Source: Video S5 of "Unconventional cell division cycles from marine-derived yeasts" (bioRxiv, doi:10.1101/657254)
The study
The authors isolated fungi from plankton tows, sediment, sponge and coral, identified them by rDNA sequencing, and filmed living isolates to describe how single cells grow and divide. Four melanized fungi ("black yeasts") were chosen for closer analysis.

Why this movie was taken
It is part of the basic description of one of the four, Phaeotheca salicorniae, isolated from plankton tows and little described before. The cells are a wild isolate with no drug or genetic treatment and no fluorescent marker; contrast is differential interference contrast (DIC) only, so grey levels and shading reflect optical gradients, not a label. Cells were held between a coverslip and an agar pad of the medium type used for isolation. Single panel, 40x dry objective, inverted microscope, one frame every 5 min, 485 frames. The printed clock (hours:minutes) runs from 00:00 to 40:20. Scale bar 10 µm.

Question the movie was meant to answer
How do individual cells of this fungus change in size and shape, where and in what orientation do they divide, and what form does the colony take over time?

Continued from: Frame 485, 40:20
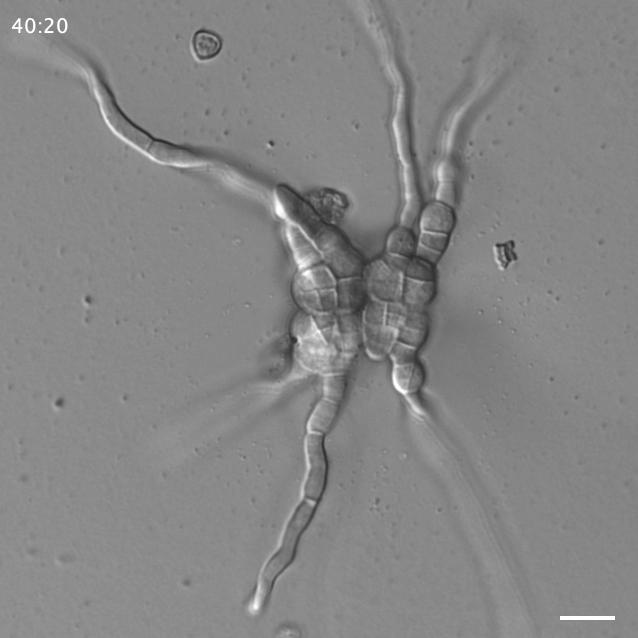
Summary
Walled cells of *Phaeotheca salicorniae* combined broad expansion, tip growth and internal septation while staying attached. The four packet cells first swelled all round, probably as turgor stretched a yielding wall. From about 07:40 to 13:00 each formed a cross-wall roughly perpendicular to the one shared with its sister. Polarized outgrowth began at about 11:20 out of focus and 12:15 in focus; by 17:05 at least five compartments were growing this way, and by 28:00 the packet had become a radial cluster of septate filaments. Most elongation was then at tips, typically 2–4 µm per hour with slow spells, probably through focused vesicle delivery. Walls cut off the first outgrowths from about 14:45 to 18:45. Later septa divided older tube (30:20, 35:05) and swollen basal segments (32:35, 33:45), while the packet subdivided in alternating planes, each new wall ending on an older one. By 39:20 one rounded segment near a filament base had a wall roughly along the filament axis. No daughter visibly detached. The granular pair and lone cells showed no clear growth, suggesting death or deep dormancy.

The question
The movie answers clearly for this packet, but only partly for the species. Cells enlarge and round up, then many extend filaments (00:00, 17:05). Septa cross cells internally, turning about 90° between successive packet divisions, apart from an oblique one; filament septa are mostly transverse, at bases and within older tube, until a swollen segment divides along the axis (33:15, 40:20). The colony becomes a multi-plane septate packet radiating septate hyphae (28:00, 40:20). Early constrictions look pseudohypha-like, but unconstricted septa in older tube favour hyphae. One packet, one focal plane, blurred tips and unseen nuclei leave typical behaviour, complete division order and any separation through mother-wall rupture unresolved.

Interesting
1. First fingers pointed away from the older wall between sister cells, in opposite directions from the two sisters. An inherited pole landmark or simply free wall could set the site. The pattern is fairly clear, the cause uncertain. Single cells, cells with an ablated neighbour, and tagged polarity proteins could separate these.

2. Tips slowed around septation. The lower left tip fell from about 4 to 1.6 µm per hour near 30:20 and from over 3 to 0.9 near 35:05, recovering each time; the first finger, lower right and lower left also slowed as basal septa formed. Some regrew narrower, with a later septum near the old tip position. In *Aspergillus nidulans*, extension keeps its rate through mitosis (PMC3691152), so septum building or a different cell cycle may matter here. I am fairly sure of the timing, not the cause. Labelled Cdc42, septins and nuclei would test it.

3. Swollen hyphal bases divided like packet cells, so growth mode may be reversible and cell width may influence division plane. A companion movie of older colonies supports reversibility: hyphae septate repeatedly into chains of rounded cells, some with crossing walls. The role of width is a guess. Imaging spindles in cells confined to different widths in microchannels, with three-dimensional wall staining, would test it.

